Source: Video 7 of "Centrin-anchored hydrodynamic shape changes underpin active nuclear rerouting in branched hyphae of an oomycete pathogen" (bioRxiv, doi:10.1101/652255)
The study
The authors make fluorescent reporter strains of P. palmivora, a filamentous plant pathogen whose hyphae are coenocytic (many nuclei in a shared cytoplasm without cross-walls). They film nuclei during cyst germination, plant infection and growth in culture to learn how nuclei move and are distributed.

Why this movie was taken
It follows nuclei around a hyphal branch point so that the speed, shape and position of individual nuclei, and the spacing of their neighbours, can be measured. The strain is LILI-td-NT, growing without a plant on V8 agar; no drug treatment is stated. Cyan: mTFP1 with a nuclear localisation signal, marking nuclei. Red: tdTomato, marking the cytoplasm and so the hyphae. Single-panel time-lapse confocal microscopy, opening with a title card. Frames are 15 s apart; the clock is printed and reads 195 s at frame 14. Scale bar 20 µm. Several branches are in view, and the frames supplied do not label which one was analysed.

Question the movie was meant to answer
How do individual nuclei move near a hyphal branch point, and how do their speed, shape and spacing from neighbouring nuclei compare over time?

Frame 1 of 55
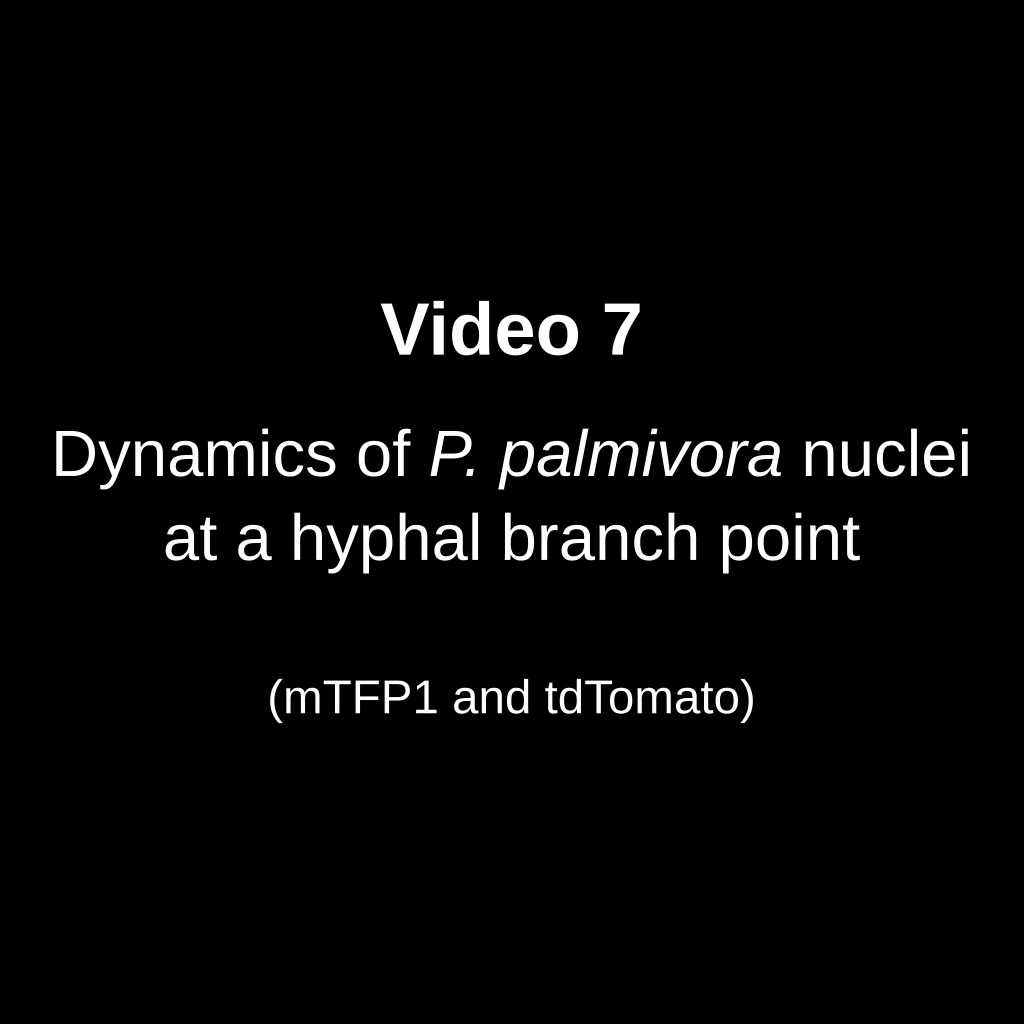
Phytophthora palmivora grows as coenocytic hyphae, tubes in which many nuclei share one cytoplasm without cross-walls. Each hypha extends at its tip, where secretory vesicles deliver membrane and wall material, while cytoplasm and organelles move forward behind it. When a side branch forms, it opens a second path, and nuclei must be shared between the parent hypha and the new tip so that each stretch of cytoplasm keeps a supply of transcripts.

In other filamentous organisms, nuclei are carried by bulk cytoplasmic flow, pulled or anchored by microtubule motors, or positioned by actin; which of these dominates in this oomycete cannot be assumed. Flow would tend to carry neighbours together at similar speeds, whereas individual motor pulling would let adjacent nuclei differ, pause or reverse. A nucleus that is pulled, or squeezed through a narrow neck, would probably stretch.

In this strain, nuclear-localised mTFP1 reports each nucleus's position and outline, and cytoplasmic tdTomato shows the hyphae that confine it. The experiment asks how speed, shape and spacing relate as nuclei pass a junction in unperturbed growth on agar.

This frame is only the title card, so no hypha or nucleus is visible yet and the starting state remains unknown.

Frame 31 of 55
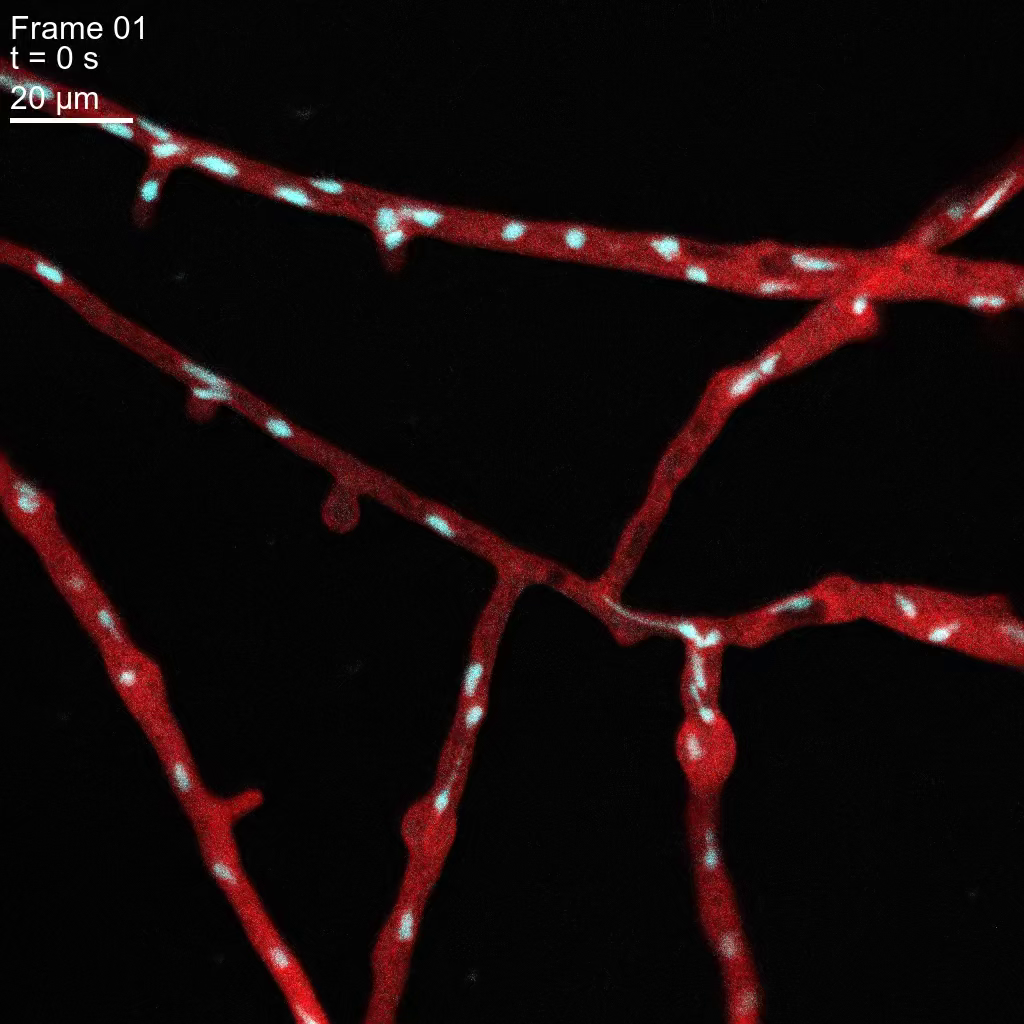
At the start of filming, this network holds its nuclei unevenly and in varied shapes, which suggests that forces act on them individually. With no earlier image of the hyphae, speed and direction are still unknown. Most mTFP1-labelled nuclei are spindles lying along the hyphal axis, but a few are nearly round.

The most deformed nucleus lies in the narrow stretch between two neighbouring junctions: a thread of nuclear signal, roughly 15 µm long, runs to a cluster at the mouth of a side branch, where several more nuclei lie in the branch neck. Pulling by microtubule motors or drag through the constriction could both draw out such a tail, and a still image cannot separate them.

Nuclei also gather at the bases of several short side branches, yet one bulb-like outgrowth has none, and a connecting branch is nucleus-free for over 30 µm. Nuclear supply is therefore not matched to each branch at this moment. Dark patches lacking tdTomato are probably vacuoles that narrow the cytoplasmic path.

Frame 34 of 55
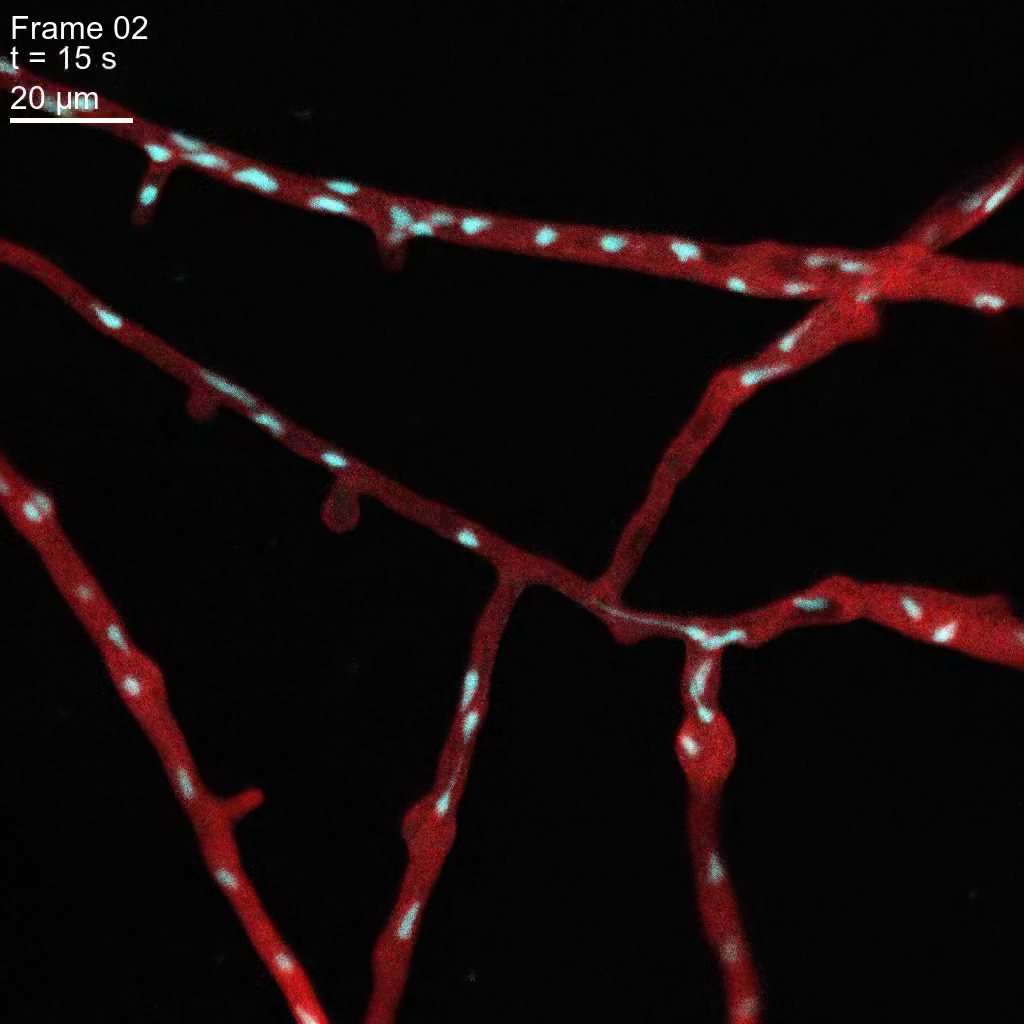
Nuclei are now being carried rapidly along two of the hyphae, in one direction within each but at unequal speeds. In the hypha feeding the chain of junctions, two well-separated nuclei advance about 10-12 µm in 15 s (0.7-0.8 µm/s), while the one nearest the first junction covers only about 5 µm, so the gap behind it shrinks. In the densely nucleated hypha, most move 5-8 µm, yet some near neighbours manage only about 3 µm.

A shared direction fits bulk flow. Unequal steps suggest added anchoring, motor forces or different positions across the flow, which one interval cannot separate.

Branch bases release some nuclei: two leave one stub's mouth, and one of them stretches along the main hypha, while a nucleus inside another short branch barely moves. The bulb-like outgrowth stays empty even as a nucleus reaches its base. Between the junctions, the threadlike nucleus keeps its thick end in place but seems to lengthen slightly at its faint far end, which extends about 1-2 µm upstream, against the oncoming nuclei. One-way flow would not draw it out in that direction, so a pull on the thin end is possible. The nuclei beside it spread past the branch mouth meanwhile.

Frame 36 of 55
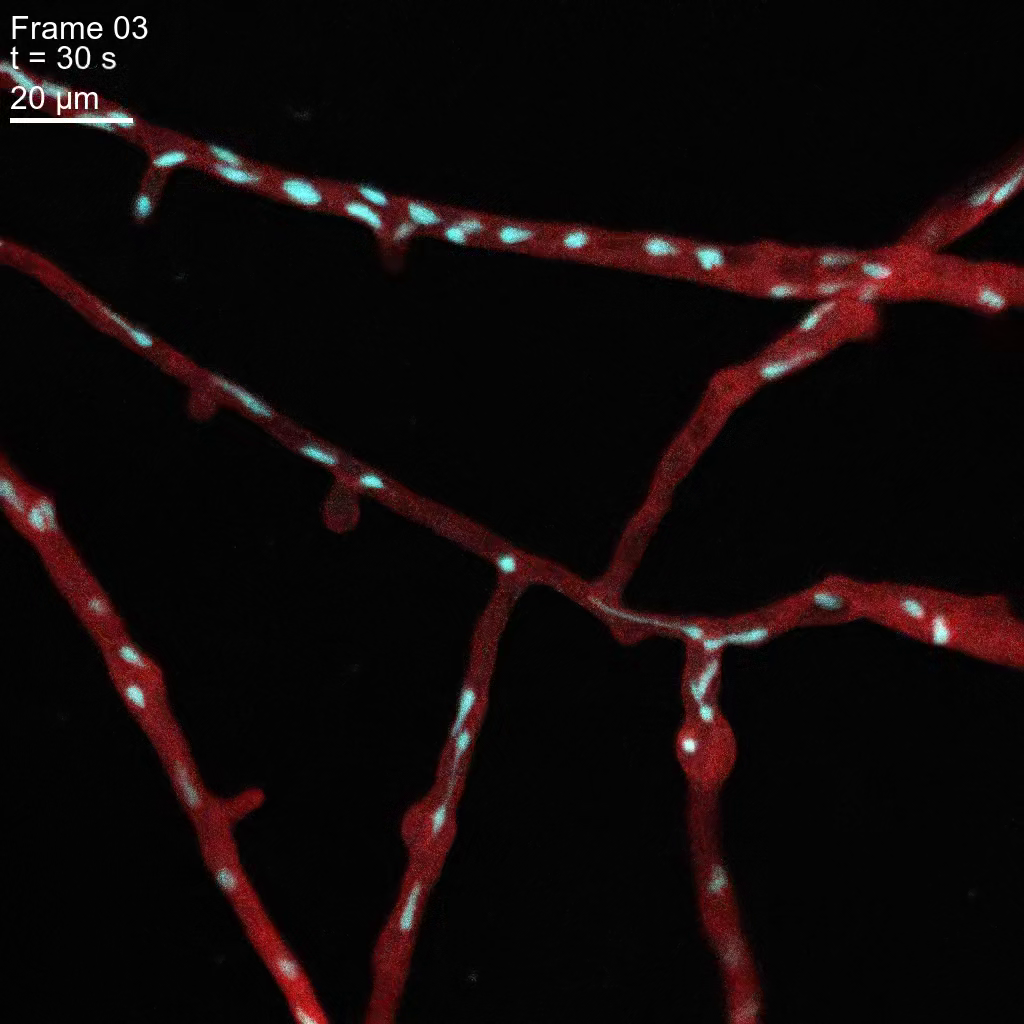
Neighbouring nuclei in the same hypha again travel at different speeds, so bulk flow alone is a poor fit. In the hypha feeding the junctions, a stretched nucleus advances about 3 µm while the next one covers nearly 10 µm, doubling the gap between them to about 15 µm. That faster nucleus also closes on the one ahead. The lead nucleus, slow earlier, now covers about 7-8 µm and sits compact and round at the first junction, so the junction has not clearly slowed or stretched it.

Nuclear tails also differ. The rearmost nucleus here now trails a thin tail, as if held from behind, whereas in the connecting branch a nucleus moves toward the wide hypha with its thin end leading. That suggests pulling from ahead, probably by motors on microtubules.

In the branch below the first junction, three nuclei move 2-3 µm outward while one farther along shifts about 2 µm the opposite way. The thread between the junctions stays fixed.

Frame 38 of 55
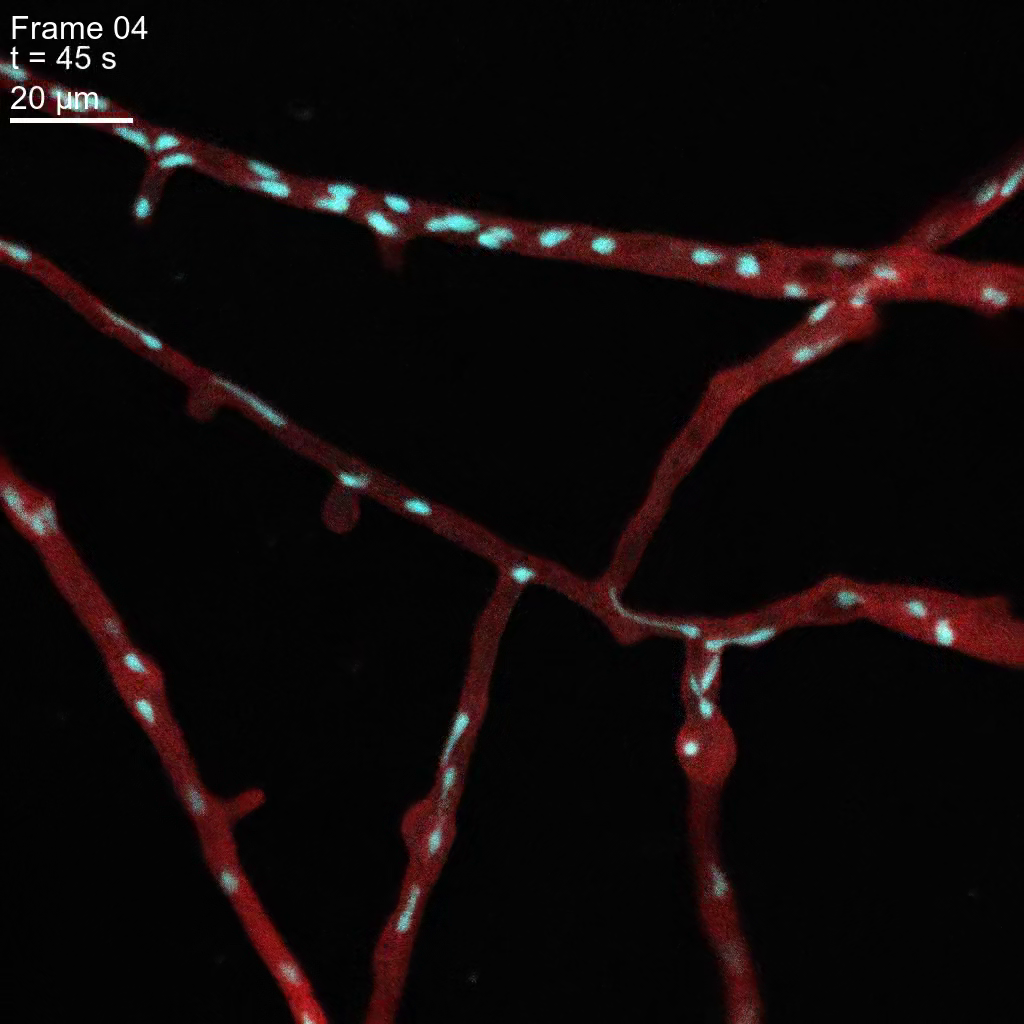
The first junction now appears to slow the leading nucleus in the feeding hypha, so the earlier doubt about this weakens. That nucleus stays compact but moves only about 3 µm, while the two behind it cover roughly 7 and 8.5 µm and narrow the gap to it. One of them passes the mouth of the bulb, which stays empty.

Farther back, the next nucleus advances about 3 µm at its front while its rear end barely moves, stretching it from about 9-10 to 13 µm. This fits a rear tether resisting flow or a forward motor pull. The nucleus behind that one also nearly stops, gaining only about 1 µm with a thin tail behind it.

The thread between the junctions, nearly fixed until now, swings its far end about 4 µm out of the main hypha and into the mouth of the connecting branch, while its thick end stays in place. Cytoplasm moving into that branch or a motor pulling there could do this. The nucleus farther up the branch moves 5-6 µm away from this junction, its body catching up with its thin leading end.

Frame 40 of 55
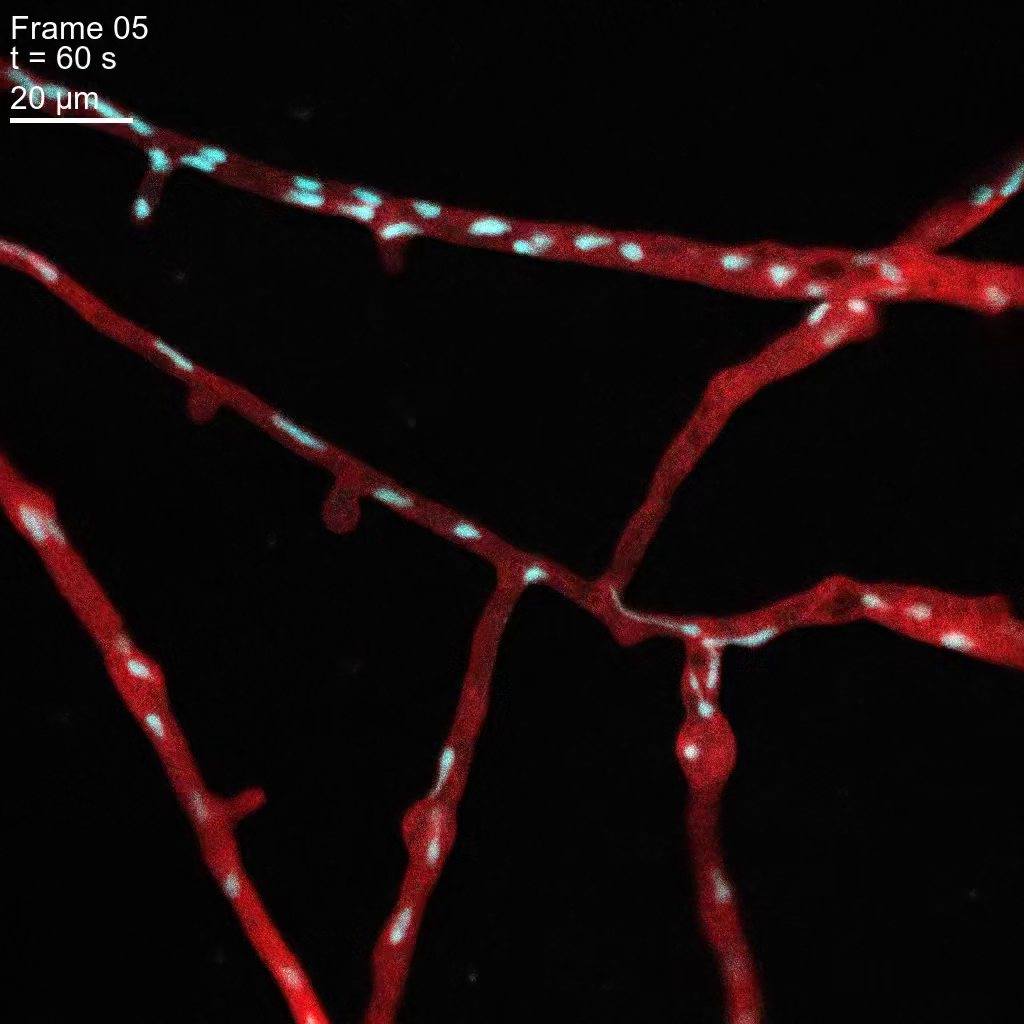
The stretched nuclei in the feeding hypha now shorten as they advance, so their deformation is reversible. In the longer one, the rear moves about 11 µm while the front moves 7-8 µm, cutting its length from roughly 13 to 10 µm. The nucleus behind it draws in its tail in the same way. A temporary rear tether that let go would explain this, and a weakening forward pull is less likely because both fronts keep moving fast.

The lead nucleus creeps only about 2 µm, just past the first junction's mouth, and stays compact. The next nucleus travels about 9 µm, narrowing their gap from about 20 to 13 µm. Meanwhile the nearest nucleus down the side branch moves about 6 µm outward, so flow may be diverting there. The thread and adjoining nuclei barely move, consistent with anchoring or little flow.

In the dense hypha, many neighbours advance together by 5-6 µm, which fits shared transport.

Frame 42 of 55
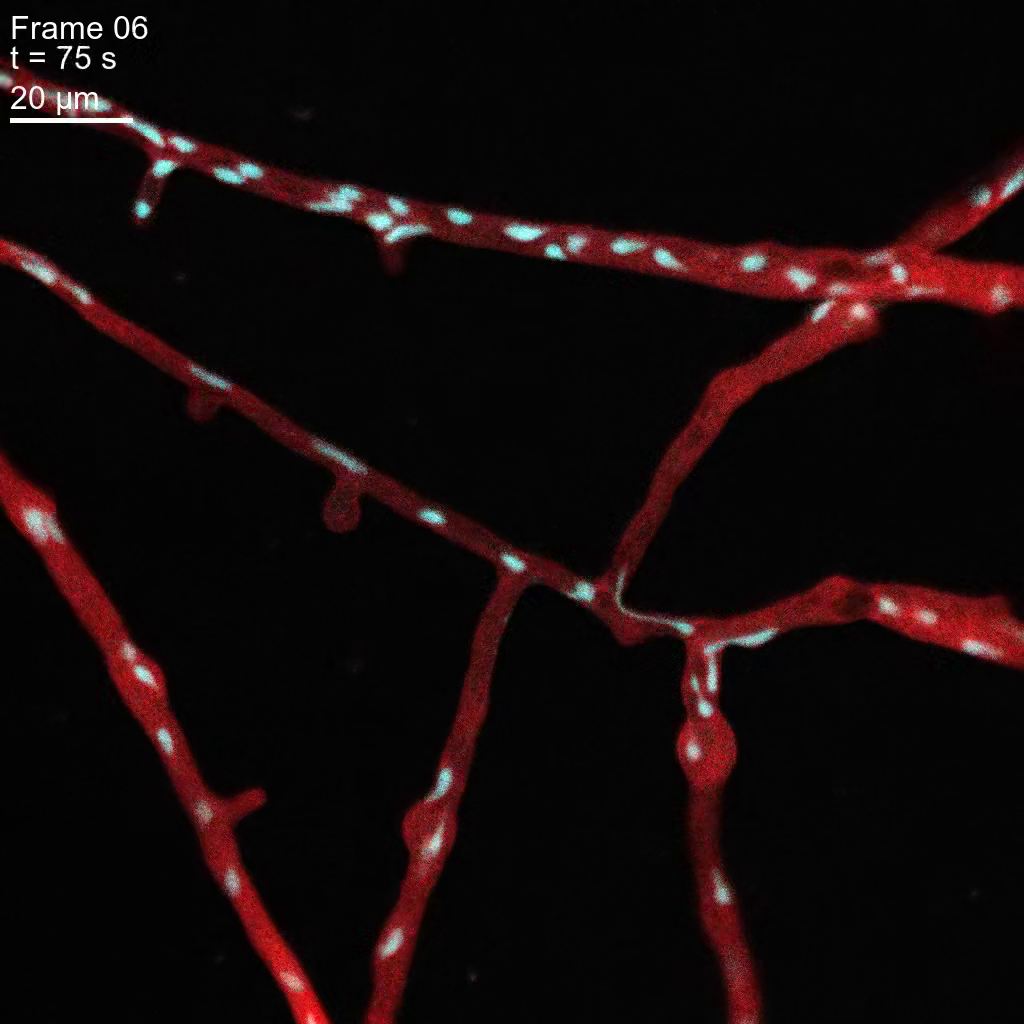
The first junction now lets its lead nucleus go: after creeping about 2 µm in the last interval, it covers roughly 8 µm and reaches the next junction, still compact. The hold was brief and not a fixed property of the junction, because the following nucleus travels about 9 µm to the same branch mouth. All the trackable nuclei in this feeding hypha now move 7-9 µm (about 0.5-0.6 µm/s) and largely keep their spacing, the best match so far to shared flow.

The thread's far end extends about 3 µm farther into the connecting branch and bends round the corner, while its thicker body slips slightly backward. Flow into that branch, or a motor pull there, could do this.

In the dense hypha, nuclei move 5-6 µm along the narrower part but only about 3 µm where it widens, as expected if flow slows in a broader tube. One nucleus at a stub's mouth advances only about 1 µm while neighbours pass, so it is probably snagged or locally anchored.

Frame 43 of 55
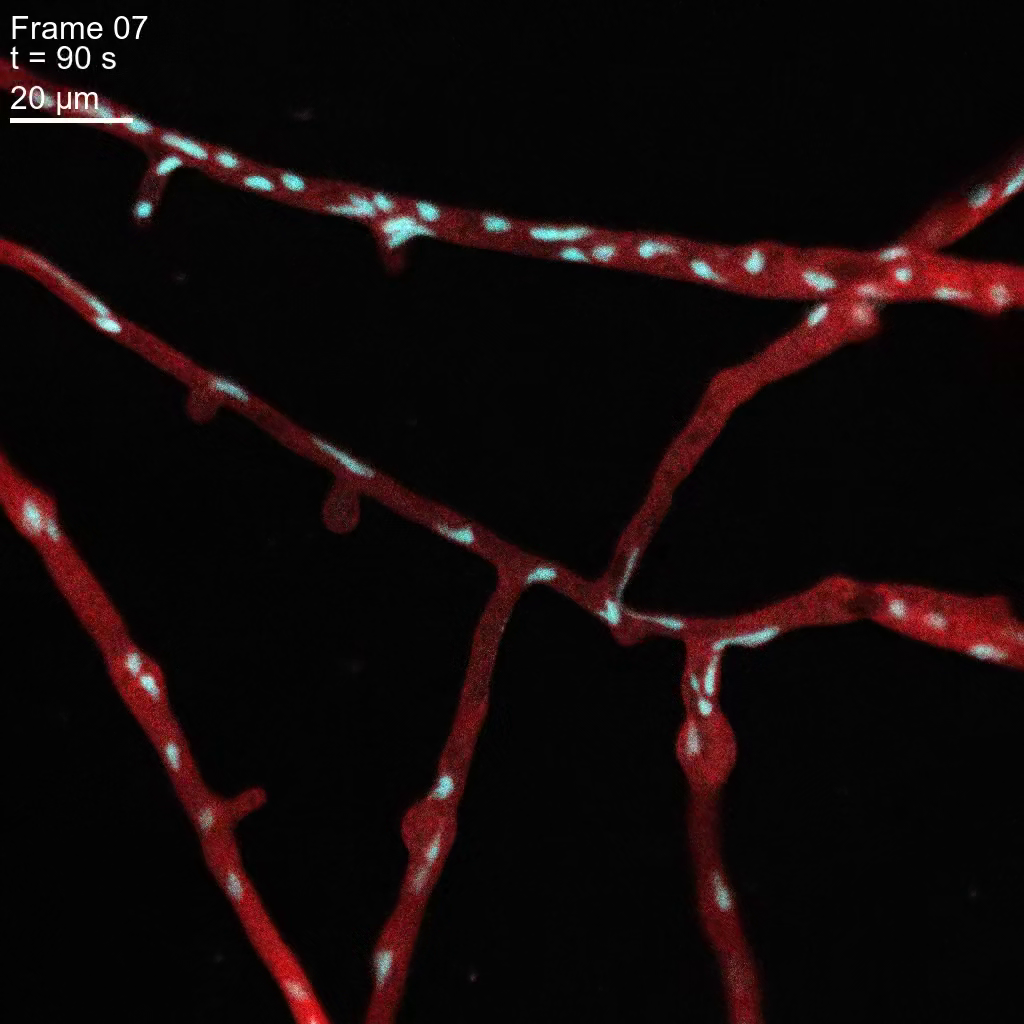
Transport in the feeding hypha becomes uneven again, so the matched speeds of the last interval were temporary. Most nuclei cover only 3-6 µm, and the long one beside the empty bulb nearly stops: its rear stays put and its front gains only about 1 µm. The gap ahead widens from roughly 18 to 22 µm while the one behind shrinks. Neighbours still move on both sides, so a local tether or snag at the bulb's mouth is likelier than stopped flow.

Farthest upstream, a compact nucleus appears to overtake an elongated one in the same tube: it runs about 14 µm (0.9 µm/s) along one wall, while the front of its neighbour along the other wall gains only 3-4 µm. Uniform flow could not make one pass the other, so the stretched nucleus is probably being held back.

The next two nuclei ahead of the bulb each move about 5 µm, and the second passes the mouth of the first junction. The leader reaches the next junction and becomes wedge-shaped beside the thread, probably from contact or forces pulling two ways. The thread's tip extends about 4 µm farther up the connecting branch while its thicker end slips back 1-2 µm, strengthening the case for flow or motor pull into that branch.

